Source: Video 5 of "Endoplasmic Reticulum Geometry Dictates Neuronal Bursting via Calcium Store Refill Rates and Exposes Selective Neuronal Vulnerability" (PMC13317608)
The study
The authors alter the shape of the endoplasmic reticulum (ER) in human iPSC-derived cortical neurons (NGN2-induced iNeurons), and use calcium imaging to test whether ER structure matters for neuronal activity.

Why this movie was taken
It compares a culture before (left panel) and after (middle panel) abundant expression of RTN3a-Halo, the short isoform of an ER-shaping membrane protein, overexpressed to perturb ER morphology. Lentivirus was added at day 8; expression was switched on with doxycycline at about day 28, and the related figure shows cells after 7 days of expression. Left and middle (yellow): cytosolic calcium, reported by Neuroburst, an mRuby-based sensor under a synapsin promoter, brighter when calcium rises. Right (cyan here, although the legend says magenta): RTN3a-Halo labelled with JF646. Imaged on an Incucyte with a 4x objective at 3.33 Hz for about 1 min; printed clocks run from 0.00 to 59.07 s. Scale bar 200 µm.

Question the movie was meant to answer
How does spontaneous calcium activity across the network, including its timing between cells, compare before and after RTN3a overexpression?

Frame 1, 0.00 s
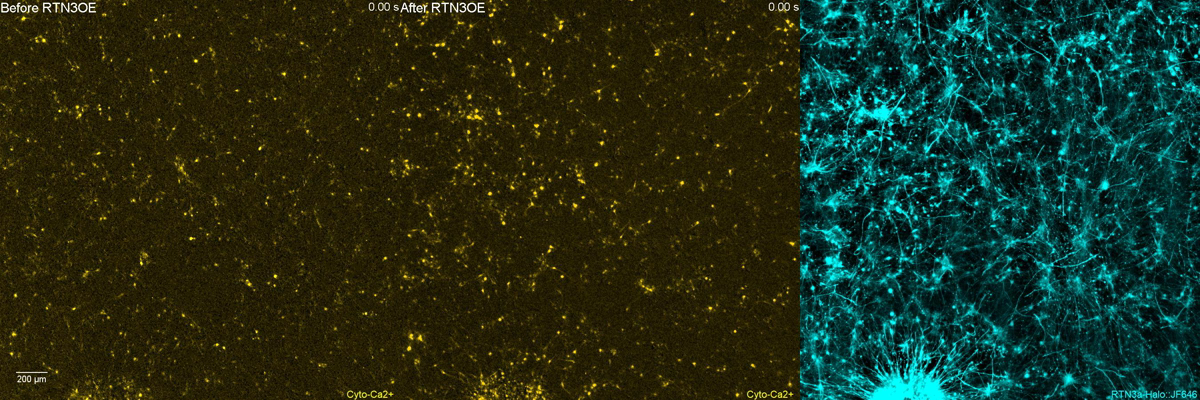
These human NGN2 neurons form a mostly excitatory, glutamatergic network. When one fires, voltage-gated channels admit calcium to the cytosol, where Neuroburst reports it; pumps and the ER then clear it over about a second or more. Cultures of this type, at four to five weeks, often fire network bursts as synapses recruit many cells together. The ER runs through soma, dendrites and axon, taking up calcium through SERCA, releasing it through IP3 and ryanodine receptors, and influencing presynaptic calcium and release. RTN3a inserts hairpins into the ER membrane that favour curved tubules, so excess RTN3a could plausibly alter this handling, and with it excitability or coupling.

RTN3a-Halo fills somata and long neurites across the field, including processes radiating from a dense cell cluster at the lower edge, so much of the network carries the perturbation. The same clusters are recognisable in both calcium panels, indicating one field imaged twice. Before expression, scattered somata and a few short neurite stretches stand out from a dim background, probably a network between bursts. After expression, more somata look bright, but one frame cannot separate higher calcium or ongoing firing from a week's extra sensor accumulation. Synchrony can be judged only over time.

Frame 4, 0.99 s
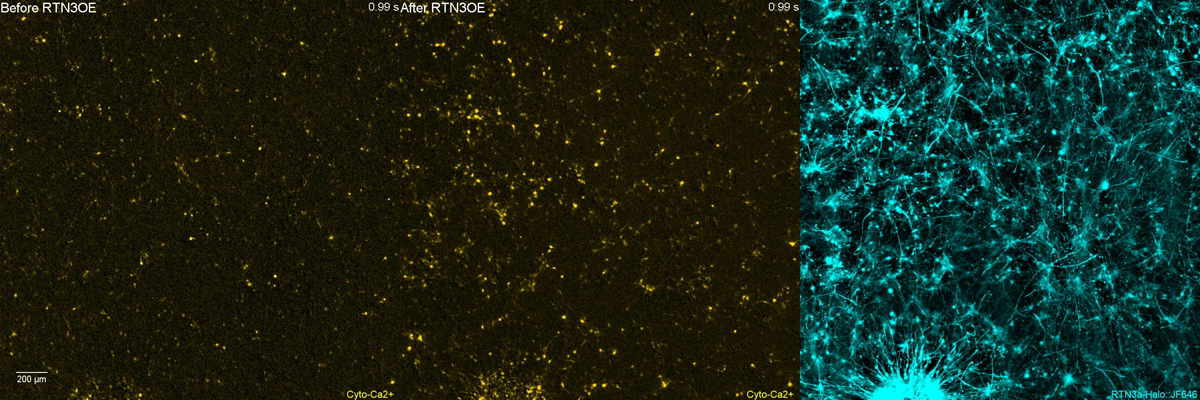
After RTN3a expression, a small group of neighbouring neurons in the middle of the field, below the bright upper cluster, probably begins firing together. Their somata are faint at first, brighten by about 0.66 s and are still bright at 0.99 s. Such a local rise fits calcium entering through voltage-gated channels during spikes, perhaps driven by shared synaptic input. At 0.3 s per frame, near-simultaneous onset cannot show which cell led, and ER release could add to the signal. Other single somata scattered across the field, about one in six, brighten over the same second while others dim, so this group is one local event among many and not part of a network-wide burst.

Before expression, no comparable group switches on. Several faint somata and neurite stretches fade, which could be calcium being cleared after earlier activity, but the background falls steeply in both panels at once, so much of this is probably not calcium. The somata that stay bright may hold more sensor or sustained calcium. One second is too short to compare event rates or synchrony.

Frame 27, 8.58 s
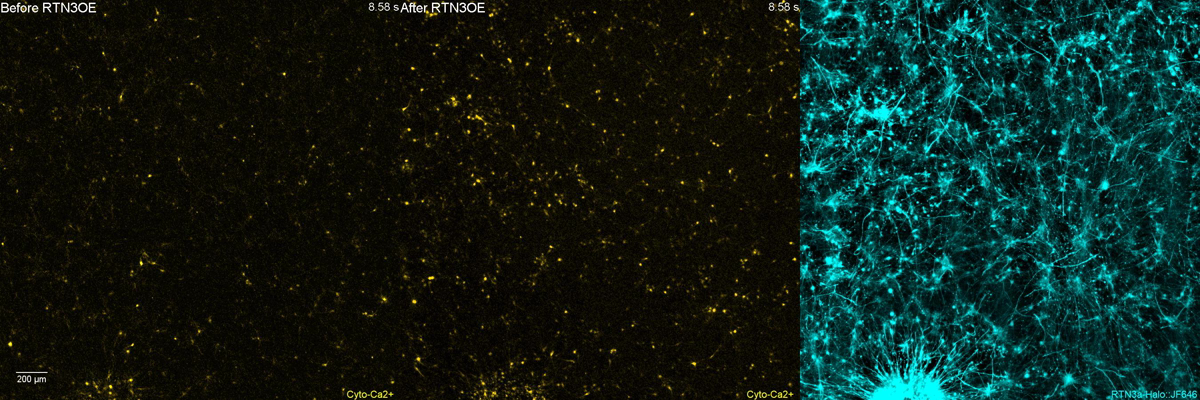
After RTN3a expression, the neurons fire asynchronously: they take turns, alone or in small groups, and no burst recruits the whole field. The middle group that lit up near 0.99 s has largely faded by about 3.6 s, which supports a local calcium transient cleared over a couple of seconds, probably by plasma-membrane pumps, Na⁺/Ca²⁺ exchange and SERCA uptake into the ER. Other cells then brighten elsewhere, including somata toward the lower right by about 3 s, a soma with a neurite toward the right by about 5 s and somata near the upper cluster by 8.58 s.

Before expression, the network is quieter but not silent, and it begins to gather activity. A small group in the lower left switches on near 5 s and stays lit, a cell near the left edge comes on by about 7 s, and the dense lower-edge cluster brightens from about 8 s, when calcium across the field stops falling and turns slightly up. Cells that stay active while others join suggest recurrent synaptic excitation beginning to accumulate.

The falling background in both panels, probably bleaching, hides slow calcium declines. The RTN3a-Halo panel is one unchanging image, so it shows which cells express it and nothing about ER movement.

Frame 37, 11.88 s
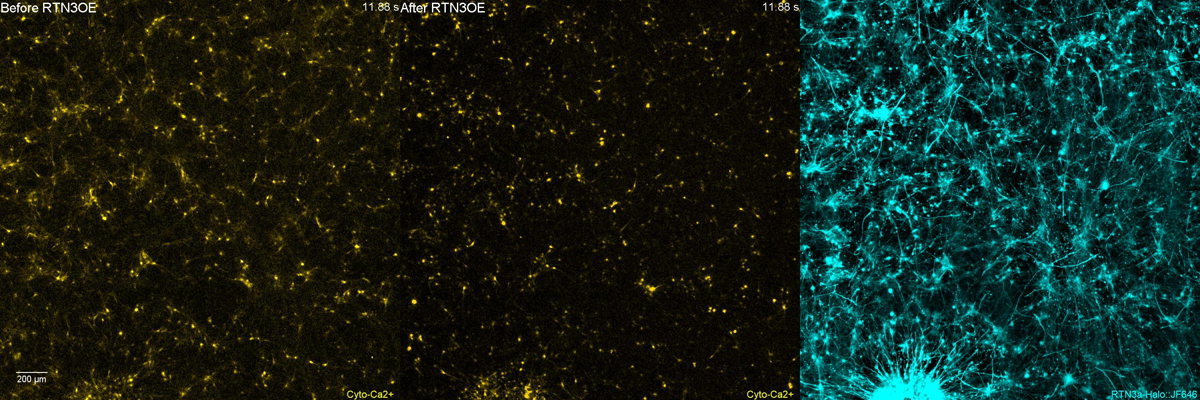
Before RTN3a expression, the network enters a field-wide burst. The dense lower-edge cluster and the lower-left group are active first, scattered neurons join from about 8.6 s, more somata and short neurite stretches follow through 10.2 to 11.2 s, then calcium rises across almost the whole field by 11.88 s. This build-up of about 3 s followed by a sudden jump fits recurrent glutamatergic excitation: each recruited cell drives others until firing becomes self-reinforcing and voltage-gated channels, probably with NMDA receptors, admit calcium. The fine neurite mesh lights up with the somata, so the brighter haze is probably largely calcium in neurites.

After expression, activity stays patchy. About a third of the somata brighten and a similar share dim: cells near the upper cluster fade by about 10.9 s while groups below it and toward the lower right switch on, with no field-wide rise. This hints at weaker coupling, but the recordings were made separately, so matching clocks mean nothing, and a burst may still come.

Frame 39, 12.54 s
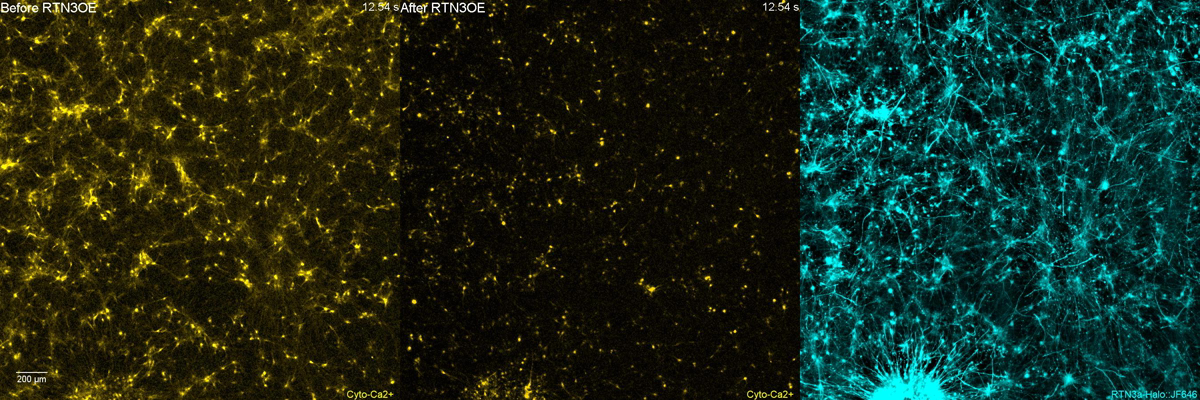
Before RTN3a expression, the burst is still building: calcium climbs in nearly every visible neuron through 12.21 s, then jumps further by 12.54 s. The level at 11.88 s was therefore an early part of the rise, not its top. A climb lasting more than 0.6 s suggests that neurons keep firing, with calcium entering faster than pumps and SERCA remove it, although slow sensor kinetics could also stretch the rise. Somata and the neurite mesh between them brighten together, as expected if spikes invade axons and dendrites while glutamate drives synaptic calcium entry. The upper cluster and a group at the left edge become especially bright, perhaps because cells and neurites are densely packed there. No travelling front is visible: left and right halves reach half of their rise together, so recruitment across the field outpaces the frame rate.

After expression, single neurons keep switching on and off. About one soma in seven brightens and as many dim over the same interval, so they cancel and there is no shared rise. This field could clearly synchronise before RTN3a was induced; whether it still can needs a longer look.

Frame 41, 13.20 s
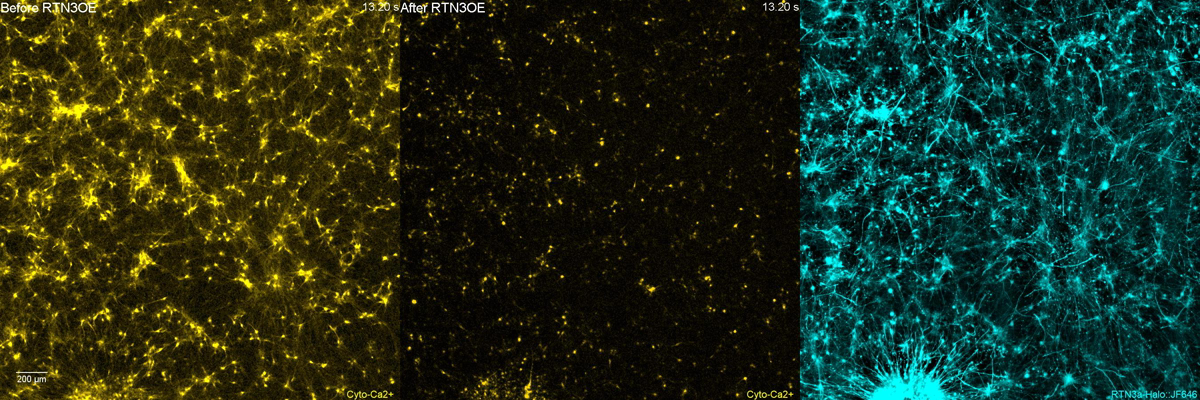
Before RTN3a expression, the neurons are still in the same burst, and calcium entry still outpaces clearance. Somata and the neurite mesh brighten again by 12.87 s and a little more by 13.20 s, so the climb has now lasted at least 1.3 s. That is long for a single spike and suggests repeated firing, probably sustained by recurrent glutamate release and slow NMDA-receptor currents. Release from ER stores could add to it, but a cytosolic sensor cannot separate that from entry across the plasma membrane. The dense clusters, including the upper one, now look close to display saturation, so the dimmer neurites are the better guide that calcium is still rising. No region visibly drops out, so the neurons remain engaged together across the field.

After expression, neurons continue their independent turnover: about one soma in seven brightens, including some below the upper cluster, while slightly more dim, among them the lower-right group. The changes cancel, and nothing resembles a shared rise.

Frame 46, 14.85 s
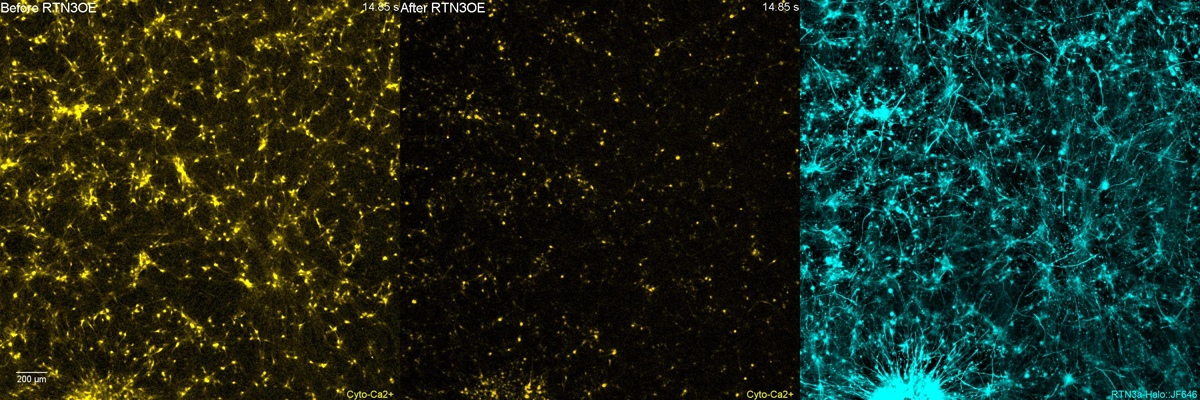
Before RTN3a expression, the burst passes its peak and calcium clearance overtakes entry. Calcium peaks near 13.5 s, then falls gradually across the whole field, so the neurons leave the burst together as they entered it. In models of human iPSC-derived excitatory networks, synaptic depression lowers firing and a slow afterhyperpolarising potassium current ends the burst [PMC11589196]; similar brakes probably act here, leaving the pumps, Na⁺/Ca²⁺ exchange and SERCA to lower calcium. The fine neurite mesh fades most clearly by 14.85 s while many somata and dense clusters stay bright. Thin processes, with more membrane per volume, should clear faster, but display saturation may hide an early fall in somata. The decay is slower than the jump at onset, and sensor unbinding may contribute.

After expression, neurons near the upper cluster, in the middle and toward the right edge brighten over roughly the last second, while the lower-right group fades. Activity in these groups overlaps, but more somata dim than brighten overall, many cells stay dim and the neurite mesh does not light up. This remains scattered local firing, not a field-wide burst.

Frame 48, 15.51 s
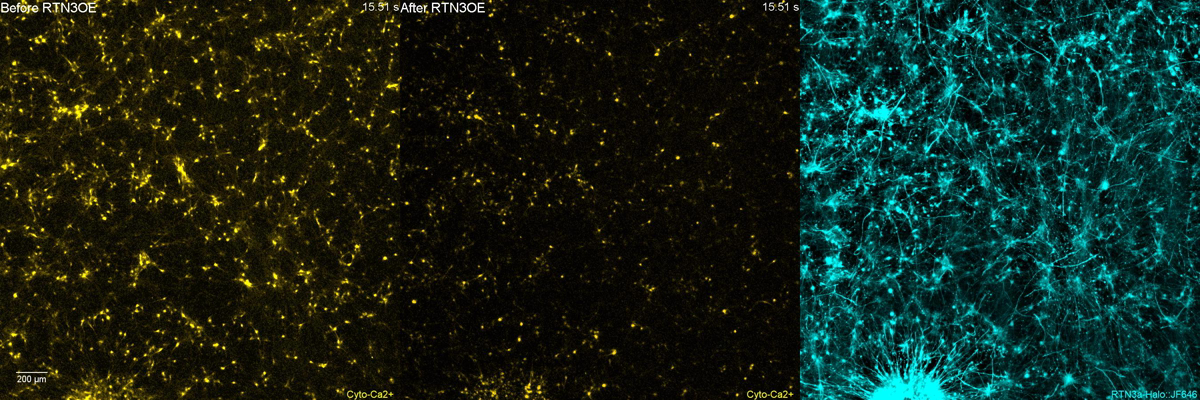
Before RTN3a expression, the neurons keep clearing burst calcium, and no region restarts firing strongly enough to reverse the fall. Calcium drops steadily across the field. The fine neurite mesh between clusters has thinned to a few faint strands, and cell groups that were merged in glare now separate into individual somata. Many somata are dimming too, so the decline is no longer confined to neurites. About two seconds after the peak, calcium is still well above its pre-burst level. This slow tail could reflect residual firing, calcium slowly returned by mitochondria, or slow sensor unbinding, and the movie cannot separate these.

After expression, some neurons around and below the upper cluster brighten a little further, while the lower-right group and a larger number of other somata dim. Recruitment is therefore not widening: cells are exchanged one for another, with no trace of the abrupt field-wide jump seen before induction.

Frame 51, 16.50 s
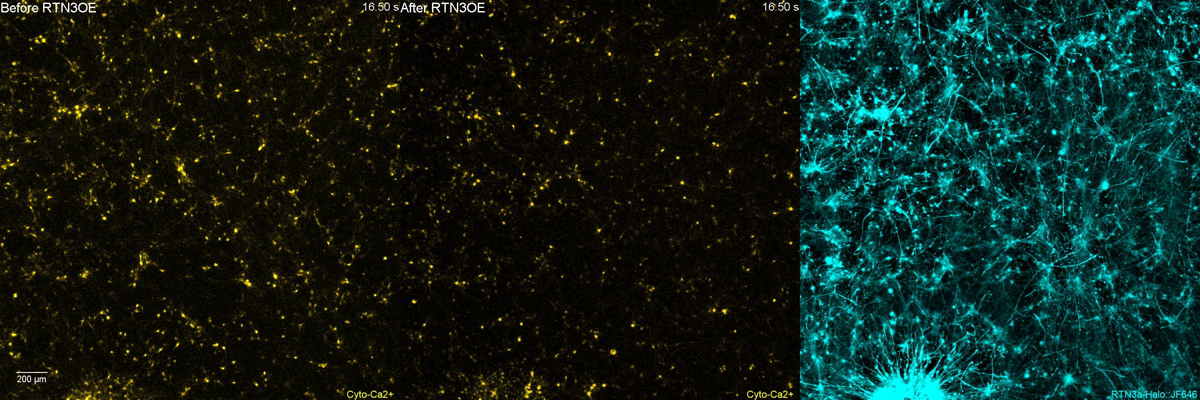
Before RTN3a expression, the neurons are completing their shared recovery from the burst. Calcium falls in somata and neurites across the whole field, fastest up to about 15.8 s and more gently by 16.50 s, as expected when extrusion and SERCA uptake slow as calcium drops. Only faint traces of the neurite mesh remain, while somata in the upper cluster and other dense groups stay brightest, perhaps because they cleared from a higher level, hold more sensor or still fire a little. No cell group visibly reignites, consistent with a post-burst refractory period in which vesicle pools refill and potassium currents hold neurons below threshold.

After expression, new somata become visible, including some in the right half, while cells around the upper cluster ease slightly and the lower-right group keeps fading. About one soma in six brightens and rather more dim, so firing passes between cells without the population as a whole becoming more active. Staggered, largely independent firing explains this best.

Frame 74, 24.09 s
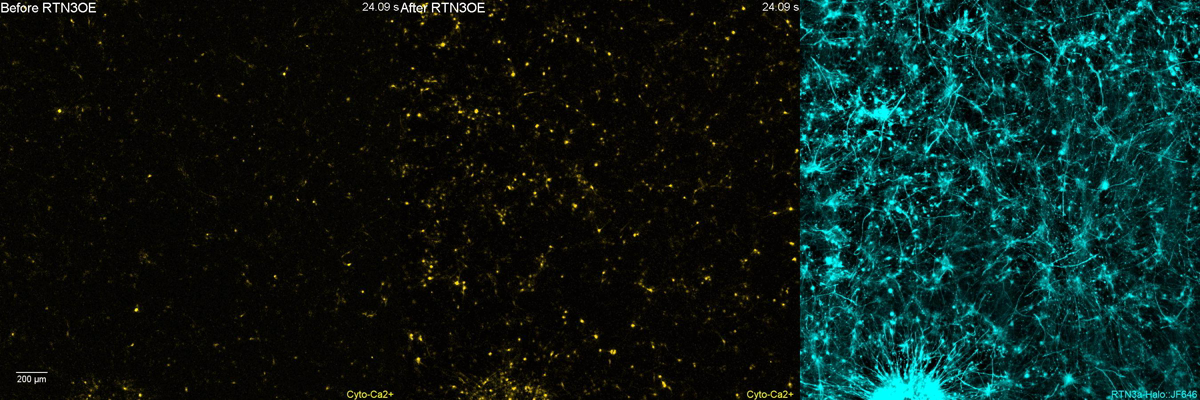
Before RTN3a expression, the neurons finish clearing the burst and the network falls nearly silent. Calcium drops quickly in most somata and in the dense groups by about 19 s, then levels off at a dim baseline, so the whole recovery takes roughly 6 s from the peak. Two isolated cells stay active without recruiting their neighbours: one in the upper cluster is lit from about 19 s and remains so, and one above the middle of the field switches on near 21 s, peaks at about 21.8 s and falls to half within 2 s. Spiking is therefore still possible, but transmission is probably depressed while vesicle pools refill and potassium currents decay. Bleaching may deepen the apparent silence.

After expression, the neurons never fall silent: in any second about one soma in six brightens, against about one in thirty in the resting network before expression. Cells around the upper cluster brighten from about 19 s to a high near 20.5 s, then ease, while somata along the left side and lower left strengthen by 24.09 s. Summed over the field, activity swells slightly near 21 s, a little more than independent firing would give, so a trace of shared drive is possible. The swell is gradual and small, and no dense neurite mesh lights up as it did in the burst.

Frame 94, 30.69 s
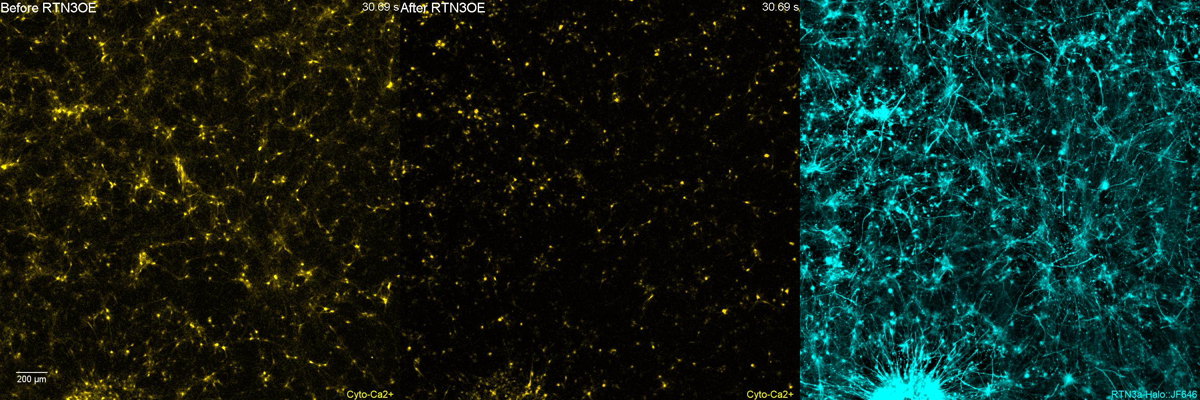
Before RTN3a expression, the network recovers its excitability and fires a second field-wide burst, about 18.5 s after the first. The lower-left group and the dense lower-edge cluster resume activity first, from about 25 s, as they did before the first burst. An elongated bundle of cells and neurites left of centre joins from about 27 s with other local groups, and a faint neurite mesh appears by 29.70 s before calcium jumps across the field by 30.69 s. The same cells leading twice suggests preferred initiation sites, although dense groups are easier to see. The slow build-up and sudden jump repeat the first burst, as expected if refilled vesicle pools and decaying potassium currents let recurrent excitation become self-reinforcing again. Because the sensor still responds strongly, bleaching cannot explain most of the silence between bursts.

After expression, neurons along the left side and lower left quieten, while the upper cluster brightens to about 27.4 s and then eases. Individual neurons and groups still fire throughout, with similar shares rising and falling, and none of this ignites a burst. The difference so far lies more in network-wide timing than in the ability to be active.

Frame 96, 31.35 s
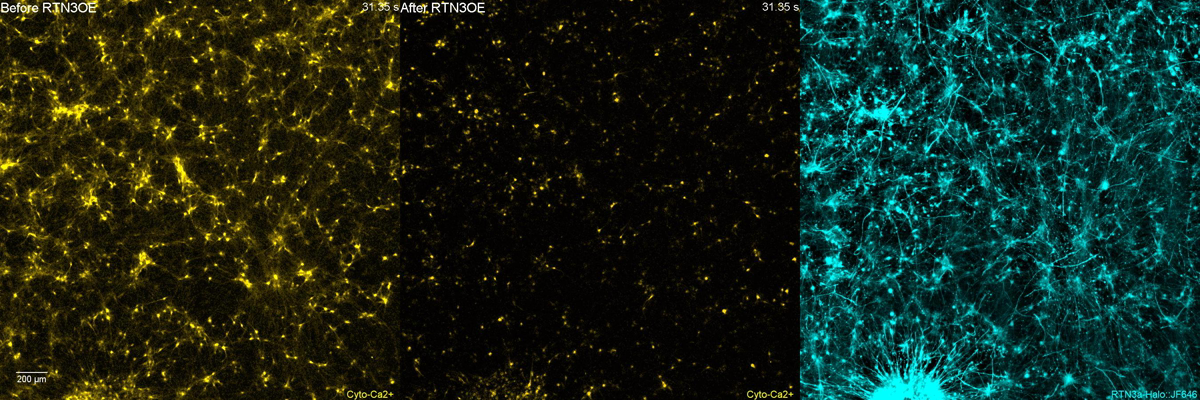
Before RTN3a expression, the neurons are still driving the second burst upward. Calcium rises steeply through 31.02 and 31.35 s across almost the whole field, so the level at 30.69 s was only an early part of the jump. The repeated increases suggest that recurrent glutamate release keeps the cells spiking, with calcium entering faster than it is cleared. Fine neurites between the clusters now stand out as a continuous mesh, consistent with activity spreading through axons and dendrites as well as somata. The upper cluster and left-edge group again become especially bright, as in the first burst. They may be densely connected hubs, but packed cells or more sensor would look the same, and although a few groups led the slow build-up, the jump itself shows no front.

After expression, a small group near the middle may brighten slightly, and elsewhere about as many somata brighten as dim. Local activity again fails to recruit the wider network over this interval.

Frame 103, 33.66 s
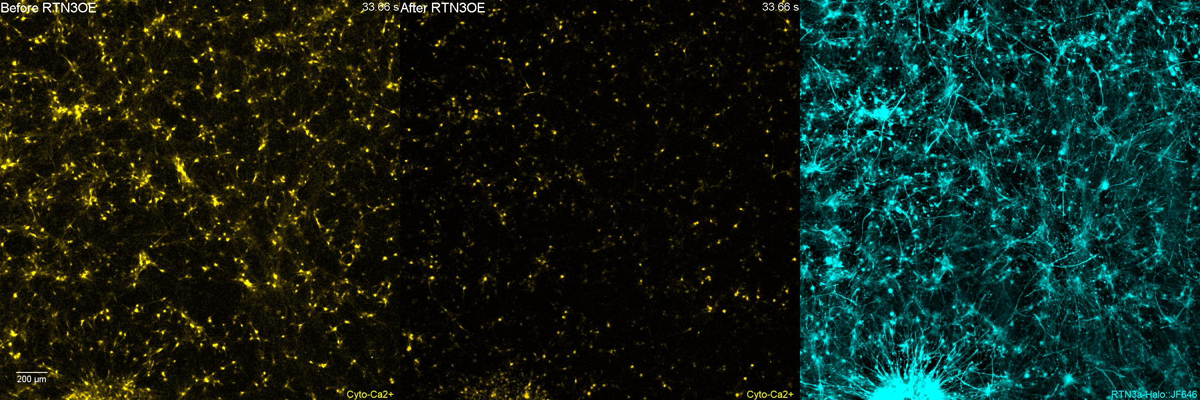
Before RTN3a expression, the neurons crest the second burst and begin leaving it together. Calcium rises slightly further to a peak near 32.0 s, starts to ease after 32.34 s and falls clearly across the whole field by 33.66 s. The neurite mesh again loses calcium sooner than the dense clusters and the elongated bundle left of centre, though display saturation may still hide early decline in those groups. The steep part of the climb takes about 1.5 s, and the mesh loses more than half of its signal in a similar time, much like the first burst. That repeatability suggests built-in termination, probably synaptic depression and slow potassium currents, with clearance then overtaking entry everywhere at once.

After expression, neurons keep turning over: roughly a quarter of the somata are brighter than 2 s earlier, some of them near the upper cluster and in the middle, and nearly a third are dimmer. These changes are scattered and never become a shared rise, so the contrast in synchrony persists.

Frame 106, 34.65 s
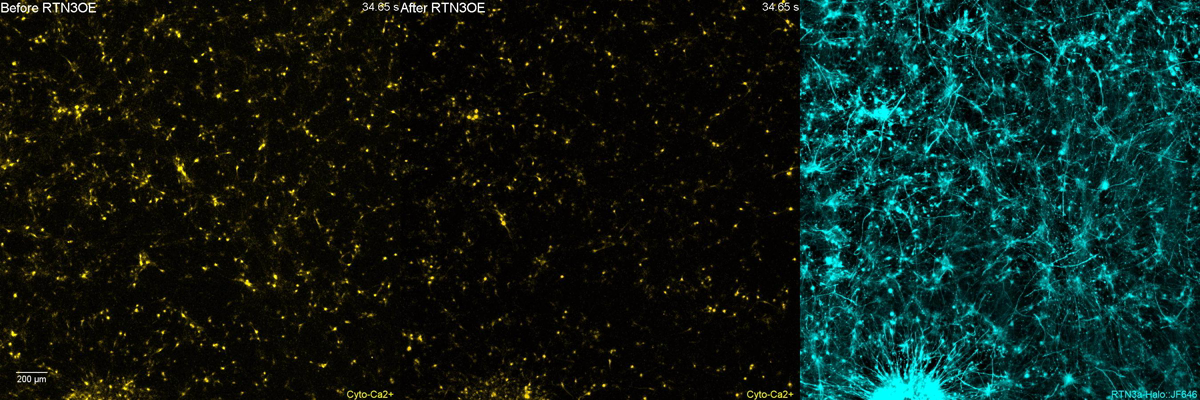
Before RTN3a expression, the neurons keep clearing calcium from the second burst, at much the same pace as after the first. The fall continues across the whole field with no regional restart, and about 2.6 s after the peak the fine neurite mesh is nearly gone. Somata in the upper cluster now separate from their surrounding haze, while the elongated bundle left of centre stays bright, perhaps because it packs many cells and neurites together. Extrusion and SERCA uptake now probably outweigh any residual spiking.

After expression, a compact group of somata with a short neurite stretch, below the upper cluster, switches on from about 33.7 s and strengthens through 34.65 s. The same spot was lit near 1, 11 and 18 s, so this is a recurrently active unit that fires to its own schedule. A few upper-cluster cells brighten over the same second. Signal in both soma and process fits spike-driven calcium entry, and the overlap could reflect shared input or chance. Elsewhere about a fifth of the somata brighten and a fifth dim, so these cells fire locally without recruiting the network.

